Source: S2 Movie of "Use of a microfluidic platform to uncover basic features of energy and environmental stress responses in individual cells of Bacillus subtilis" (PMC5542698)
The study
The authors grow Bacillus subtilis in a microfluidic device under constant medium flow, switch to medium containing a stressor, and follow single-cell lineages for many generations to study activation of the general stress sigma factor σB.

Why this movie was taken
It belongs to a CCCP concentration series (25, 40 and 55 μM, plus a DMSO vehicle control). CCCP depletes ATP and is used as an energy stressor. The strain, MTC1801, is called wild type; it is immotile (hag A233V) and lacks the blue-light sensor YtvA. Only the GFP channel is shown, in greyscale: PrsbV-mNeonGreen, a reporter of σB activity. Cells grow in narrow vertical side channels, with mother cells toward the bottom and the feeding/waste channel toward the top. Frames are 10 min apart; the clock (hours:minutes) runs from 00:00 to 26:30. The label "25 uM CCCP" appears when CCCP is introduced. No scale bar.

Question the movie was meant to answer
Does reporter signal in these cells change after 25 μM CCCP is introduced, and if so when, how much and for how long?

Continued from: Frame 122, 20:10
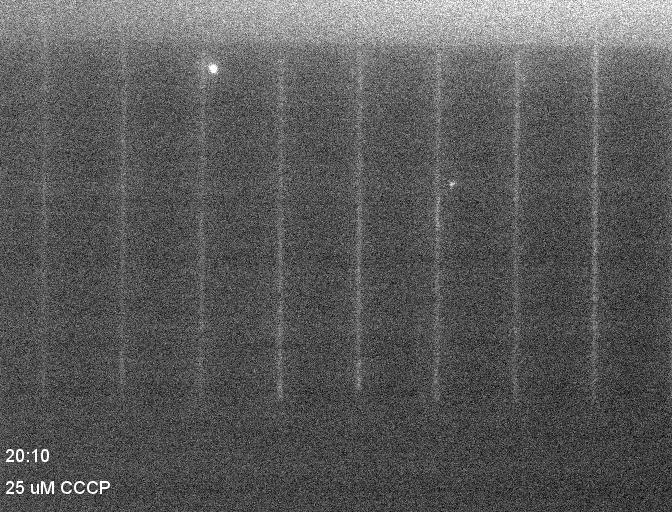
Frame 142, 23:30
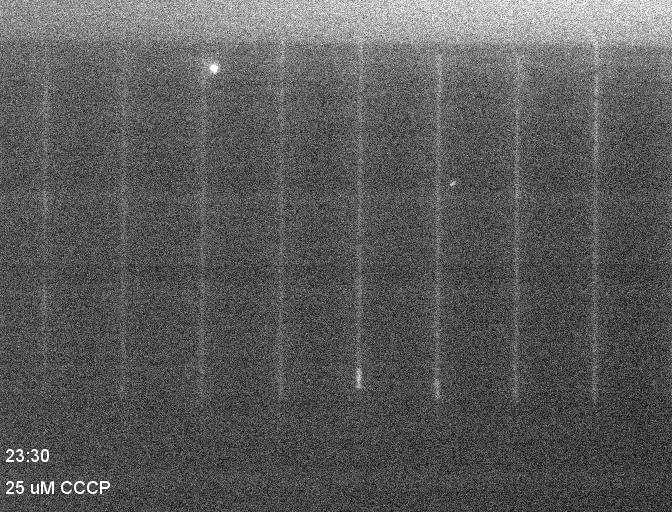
The innermost cell or cells of the fifth lineage have stayed bright for about three hours, unlike earlier patches that outflow soon removed. The closed-end stretch begins to brighten around 20:00, is a short, distinct segment by 20:40, and reaches about four times its neighbours' signal by 21:20. It then stays at that level, without lengthening or moving outward, through 23:30. A mother doubling every 25 minutes with σB continuously on should hand bright reporter to her daughters, yet the cells beyond her stay dim. She has therefore probably stopped growing, so PrsbV expression at first accumulated undiluted. The plateau suggests that net accumulation then ended too, as in a damaged or dormant cell that simply retains its fluorescence; a sporulating cell is an alternative. Her relatives still extend past the mouth.

The sixth lineage's 20:10 stretch is gone by 20:40, and the third's brief one at 22:20 by 23:00, consistent with outflow. The sixth's closed end is about twice as bright as its neighbours at 23:30. The other lineages are near baseline, so the shared rise around 09:00 has not recurred after 16 hours of CCCP.

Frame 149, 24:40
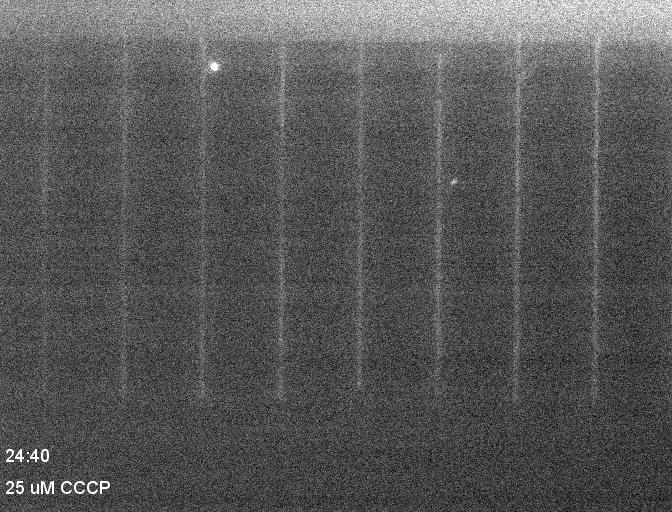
The innermost bright cell of the fifth lineage has probably died. It stays bright and in place through 24:30, but by 24:40 only weak signal remains at the closed end. Even a 27-minute doubling would dilute mNeonGreen by only about a quarter in 10 minutes, and no bright segment appears farther along that column, so neither growth nor outflow explains the loss. Sudden lysis or membrane leakage would. Dim relatives may already have grown into the space, or an emptied cell may remain. This favours the earlier idea of a damaged, non-growing cell. It cannot be attributed to CCCP: innermost cells of the sixth and fourth lineages also lost their signal within about 10 minutes at 01:40, 06:00 and 07:10, before CCCP was labelled.

The sixth lineage's brighter closed end also halves abruptly between 23:40 and 23:50, faster than growth would dilute it and with no bright stretch clearly carried outward, so a cell there may have leaked as well.

Elsewhere growth continues. A brighter stretch in the fourth lineage moves about 1.6-fold farther from its closed end between 24:20 and 24:40, roughly a 30-minute doubling time. After more than 17 hours of CCCP, PrsbV is patchy around its early level, with no second shared response.

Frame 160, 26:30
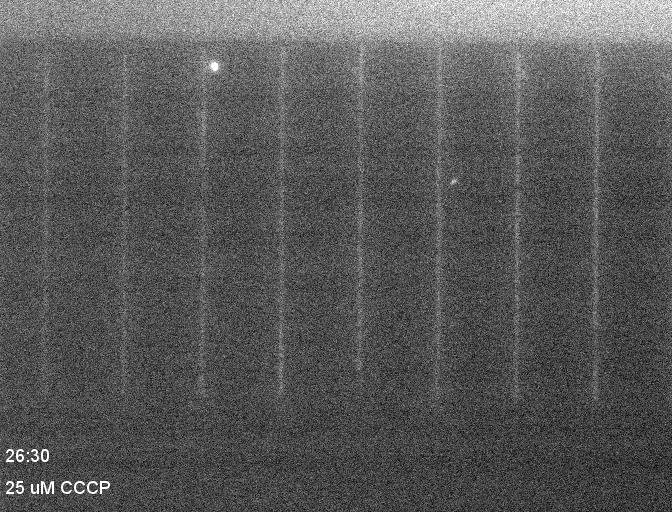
The lineages finish the movie still growing, with σB at its early basal level about 19 hours after the 25 μM CCCP label. The eighth sends a strand of descendants past its mouth at 25:20 and the sixth protrudes at 25:50, so outflow continues. Cells double about every 26 minutes. A short brighter stretch in the seventh at 25:50 and slightly brighter inner cells in the fourth at 26:30 are at most local PrsbV fluctuations, like those before CCCP.

In the fifth lineage, signal in the dead cell's place is close to that of ordinary neighbours until about 25:00, then fades toward background by 25:30 and stays low, so the visible column ends about one bright-cell length short. Relatives that had filled the place may have lost their contents too, or the dead cell's residue leaked away slowly. Growing relatives still fill the channel beyond it.

The lineages thus gave one shared, transient response, around 08:50–10:00, and nothing sustained. Their later growth and low reporter suggest that most cells again keep enough ATP for RsbW to hold σB, or that the circuit has adapted to the continued stress.

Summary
Each side channel holds a growing lineage whose descendants are pushed toward the flow. From other work, RsbW restrains σB; in energy stress, RsbP–RsbQ dephosphorylate RsbV, which sequesters RsbW and frees σB to activate PrsbV, while falling ATP weakens RsbW's kinase activity (PMC3183031). Growth dilutes stable mNeonGreen and carries it away.

The cells start with faint signal, brief uncoordinated patches and a doubling time near 25 minutes. From 03:20, before CCCP, all eight lineages slowly brighten to about 1.7 times that level as doubling slows to about 36 minutes; less dilution explains most of this. The CCCP label appears at 07:20 without a step. At 08:50 outer cells are pulled from several lineages, growth almost stops and all the cells brighten together, peaking at 09:10. Growth then recovers to a 25-minute doubling and the signal drains away by 10:40. Later events are local: a pulse in the eighth lineage (about 14:00), widening in the fourth (15:50–19:30) and a persistent bright cell in the fifth (20:00–24:30).

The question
Yes: the signal rises in all lineages, once and transiently. Summed across the cell width, it climbs from about 1.6 times its early level at 08:40 to 3 times at 09:10, 1 h 50 min after the label, falls to 1.5 by 10:00 and 1.1 by 10:40, then stays at the starting level to 26:30. Relative to the level just before it, the rise is about 1.8-fold. Focus does not explain it, because the cells' apparent width hardly changes. Stalled growth supplies part of it, since reporter then accumulates undiluted, but the gain between 09:00 and 09:10, as growth resumes, needs roughly a threefold higher synthesis rate.

The companion movies support a CCCP effect. With DMSO the signal stays within about 20% of its early level. With 40 μM and 55 μM it rises 20–30 minutes after the same label time and reaches about 3.7-fold within an hour; at 55 μM two further shared peaks follow. Cells lacking RsbP show at most a small, noisy rise at 55 μM. The 25 μM response is thus smaller and about an hour later. The simultaneous cell loss and brighter medium suggest that CCCP reached these cells only around 08:40. The rise before the label, absent from the DMSO and 40 μM movies, makes this a disturbed baseline, so the size at 25 μM is uncertain. Repeats with a flow tracer would settle this.

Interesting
1. The cells nearly stop growing between 08:40 and 09:00, then recover to their fastest growth while CCCP is still labelled. They may compensate for lost proton motive force, or the effective dose may fall. Confidence in the growth change is high, in the cause low. An ATP sensor and a dye carried with CCCP would distinguish these.

2. Growth slows and reporter rises before CCCP. Reduced medium supply, perhaps from chains in the feeding channel, is a guess. A constitutive reporter would separate slower dilution from σB activity, because both reporters should rise if dilution alone is responsible.

3. Innermost cells repeatedly lose their signal within about 10 minutes: the sixth lineage's at 01:40 and 07:10, the fourth's at 06:00 and the fifth's at 24:40. The fifth's first stopped growing, brightened until 21:20 and held steady. These are probably lysing mothers, and since three losses precede the CCCP label, CCCP is not needed. I am confident about the losses, less about lysis. Propidium iodide and phase images would help.

4. The fourth lineage's inner column widens at 15:50, spills past its former closed end and is narrow again by 19:30. Chained cells probably buckled side by side, though swollen cells are possible. Confidence is low to moderate. A membrane dye would distinguish these.

